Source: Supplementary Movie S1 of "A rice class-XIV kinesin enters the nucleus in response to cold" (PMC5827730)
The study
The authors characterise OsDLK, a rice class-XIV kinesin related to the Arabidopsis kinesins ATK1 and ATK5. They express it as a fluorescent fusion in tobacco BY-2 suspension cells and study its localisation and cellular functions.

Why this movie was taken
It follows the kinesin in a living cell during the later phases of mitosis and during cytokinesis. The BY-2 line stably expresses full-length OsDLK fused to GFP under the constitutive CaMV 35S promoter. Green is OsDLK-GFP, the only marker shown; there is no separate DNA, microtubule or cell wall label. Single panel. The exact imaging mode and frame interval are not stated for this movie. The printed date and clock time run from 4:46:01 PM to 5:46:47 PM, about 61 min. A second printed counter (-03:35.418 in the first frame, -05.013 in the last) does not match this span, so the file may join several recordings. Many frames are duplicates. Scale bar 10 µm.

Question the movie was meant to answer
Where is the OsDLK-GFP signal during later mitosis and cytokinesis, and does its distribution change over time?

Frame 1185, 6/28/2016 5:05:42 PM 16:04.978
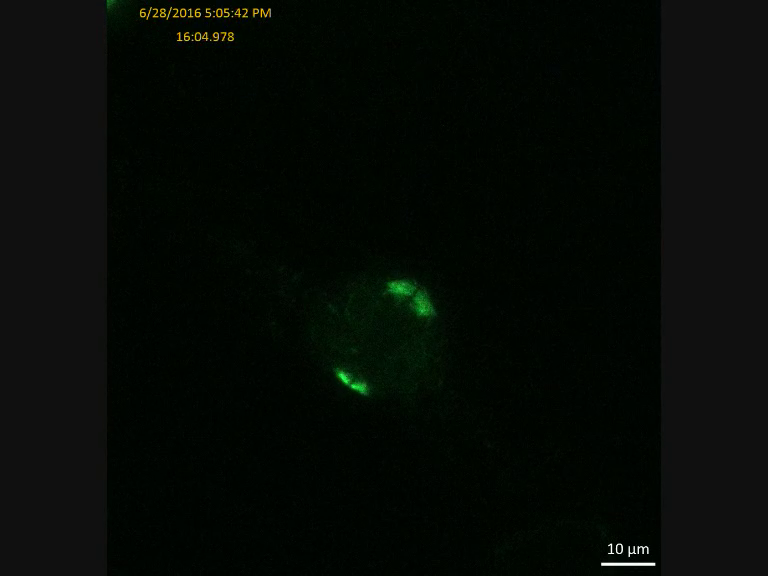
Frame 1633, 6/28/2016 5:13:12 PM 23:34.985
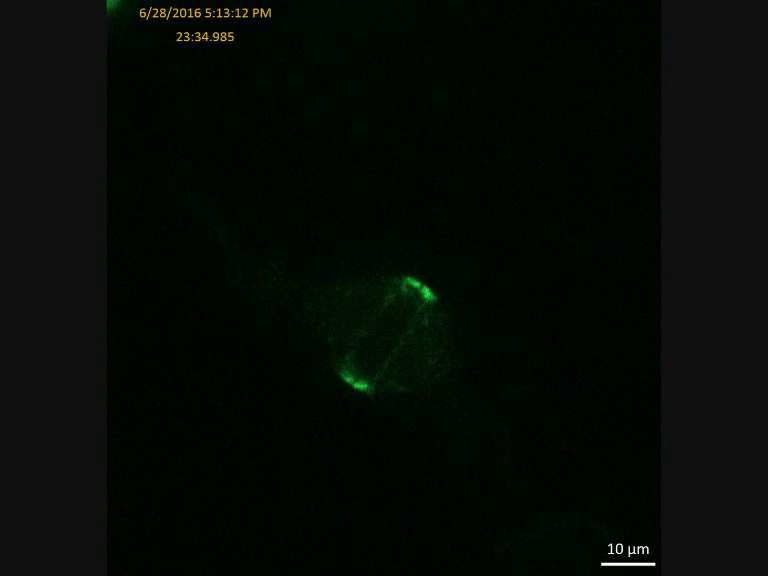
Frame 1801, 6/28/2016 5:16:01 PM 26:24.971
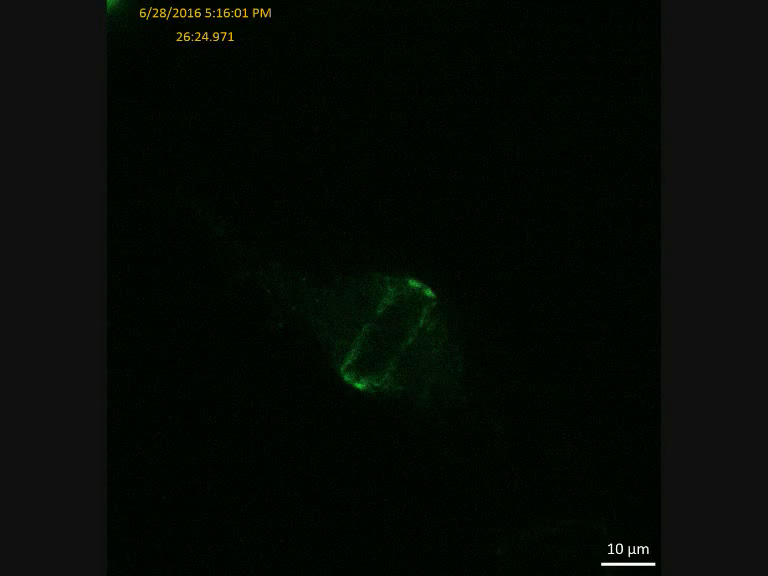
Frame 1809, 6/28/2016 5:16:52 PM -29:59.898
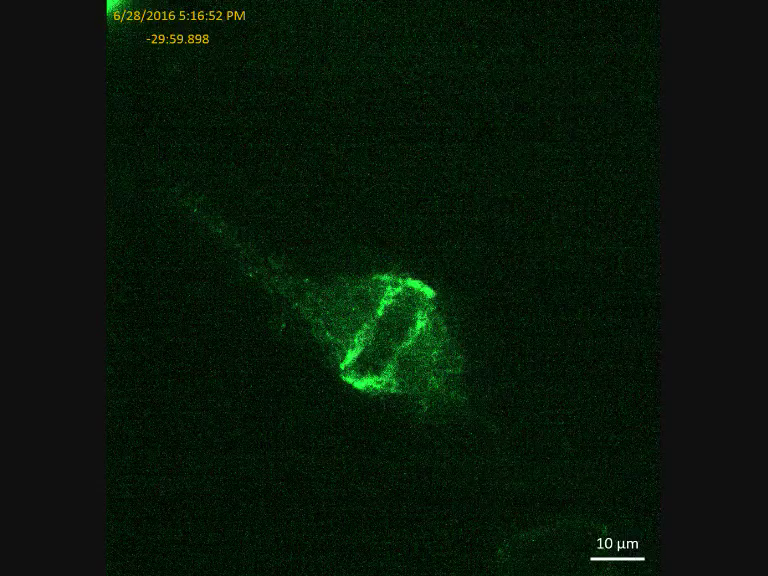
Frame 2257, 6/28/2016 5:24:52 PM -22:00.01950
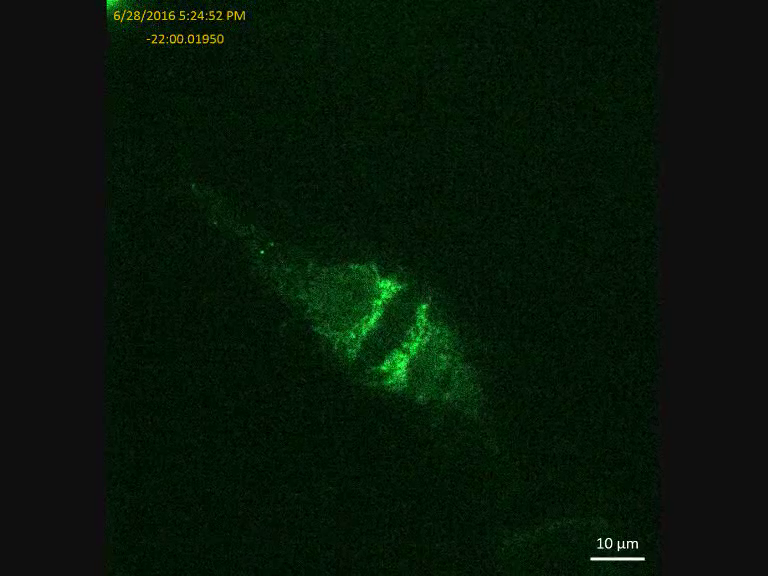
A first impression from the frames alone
The edge that reaches its limit first is not dismantled first; both cortical remnants disappear at nearly the same time. Seen: one paired cluster is already a thin flat band by about 5:03-5:05, while its partner stays thick until about 5:10 and flattens near 5:13. Both then persist and disappear within a couple of minutes of each other (about 5:20-5:22), and the early-flattened one keeps its thread slightly longer. The early edge therefore lasts roughly 16-18 min after flattening and the late one roughly 8 min. Established: phragmoplast microtubules disassemble as the plate matures and attaches. Inference: if local cortical contact alone started disassembly, the early edge should go first. Near-synchronous loss suggests a cell-wide or ring-wide signal, such as completion of the whole ring or a cell-cycle change. The notes describe the uneven growth and the loss, but not this mismatch in dwell times.

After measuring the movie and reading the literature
Uneven arrival, shared exit of division machinery edges
In the single dividing tobacco cell filmed, one edge of the wall-building machinery reached its outer limit 5-8 minutes before the other and thinned there, but its thin remnant stayed until the second edge arrived and both then faded together.

Everything here rests on one cell, one optical plane and two edges. The tests that would decide the matter, three-dimensional imaging of tubulin with a membrane dye in many cells, cannot be run on these files.

Plant cells divide by building a wall outward from the centre. The microtubule array that builds it, the phragmoplast, expands as a ring, and its edges need not arrive together. The first reader noticed that the edge arriving first here was not cleared first.

The unequal arrival is real. The lower-left front stops at about 5:03; the upper-right front slows at about 5:08:35 and reaches the same distance by 5:10-5:11. The early edge thins within minutes while the late one stays thick and grows. So the early edge loses its bulk first, and what lingers is a thin residue.

The brightness of that residue is nearly flat for about six minutes, then turns down between 5:09 and 5:10, as the late edge nears its limit. This survives four strip positions and a strip that moves with the band, and three control regions do not start dimming then. Both strips then decay at similar rates, and after the splice both reach half of their restart level within about 12 s, near 5:19. Dwell is about 16 min against 8-10 min.

Several measurements go the other way. The early band's area and total signal shrink steadily from 5:03, with no clear pause. The late edge's onset of dimming ranges from 5:08 to 5:13 by measure. The early edge's tail ends about a minute sooner, opposite to the first reader's claim. The gain change at frame 1807 falls inside the final loss, and late edge signal merges with strands of the daughters.

What is seen is unequal dwell and shared late dimming of OsDLK-GFP. Contact with the wall, microtubule loss and any ring-wide or cell-wide signal are untested. I slightly favour coordinated clearance of the residue, about 0.45, over continuous local loss, feeding from ring segments out of plane, or a plateau that precedes true insertion. OsDLK leaving the microtubules is also possible, although they overlap in a fixed cell.

The source figure shows the thin and thick pair without comment; the passages read give only overall timing. The nearest paper reports asynchronous attachment in Arabidopsis, and remnants at a connected plate are known. The per-edge dwell comparison is what remains new, in one cell of an overexpressing line.

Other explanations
1) Out-of-plane replenishment: the LL section is fed by neighbouring ring segments still growing. For: single section; asynchronous attachment round the rim is published. Against: LL stays narrow and stationary. Not tested. About 0.2.
2) Slow continuous local disassembly at LL with no waiting, slower than at UR. For: LL area and total fall steadily from 5:03 to 5:15. Against: brightness per pixel has a break that survives strip choice. About 0.2.
3) Plateau is not contact; LL inserts only near 5:10. For: no wall marker, cell outline not visible beside the plate. Against: flattened band, both edges stop near 62-63 px. Not tested. About 0.15.
4) OsDLK relocates to the daughters at a cell-wide moment while microtubules persist. For: nucleus-side threads appear as bands fade; a daughter region stops falling at 5:09:45; no live tubulin. Against: OsDLK and tubulin overlap tightly in 1 fixed telophase cell shown. Overlaps with the main explanation; not separately excluded.
5) Focus drift or bleaching. Against: neighbour arc steady though dim, threads brighten while bands dim, control regions do not dim at the break. About 0.05.
6) Chance coincidence of two local delays: cannot be excluded with n = 1.

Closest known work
Nearest: PMC10355833 (passages read), Arabidopsis root. Same: attachment is not synchronous round the rim, giving a discontinuous phragmoplast after unilateral attachment; microtubules disassemble after attachment. Differs: no dwell time at the attached edge and no shared loss in the passages read; its scheme implies loss at the attached side. Left as new: per-edge dwell times in one BY-2 cell and dimming of the early remnant near arrival of the late edge.
PMC7866812 (passages read): phragmoplast microtubules disappear after fusion, and remnants can be seen at a connected wild-type plate; fixed cells, no per-edge timing.
PMC12804373 (review passages read): the ring gradually disassembles as final fusion occurs; kinase control of turnover; no two-edge test.
PMC11074315 (passages read): Arabidopsis tubulin kymographs, about 20 min to full disassembly; no per-edge dwell in the passages read.
PMC2490694 (passages read): BY-2 plate growth rates; PMC4171706 (passages read): guidance to the cortex; PMC13323771 (passages read): nothing relevant.
Maize and TAN1/POK papers: titles and abstracts only. Work on polarised cytokinesis and cytokinesis phases, recalled from memory, was not found in the searches.

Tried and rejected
Half-maximum integrated intensity alone was misleading because the threshold falls with the band and strands enter the mask after frame 1807. The midline-gap score was too noisy late. LL above-threshold signal in the large window turns flat or slightly up after about 5:11 (+0.009 per min); nucleus-side threads enter that window, so it was set aside, but it does not support fading. The moving-strip sum gave no precise break and the area no pause; both are kept as evidence against. Intensities were not joined across the splice. S2 has no dividing cell.

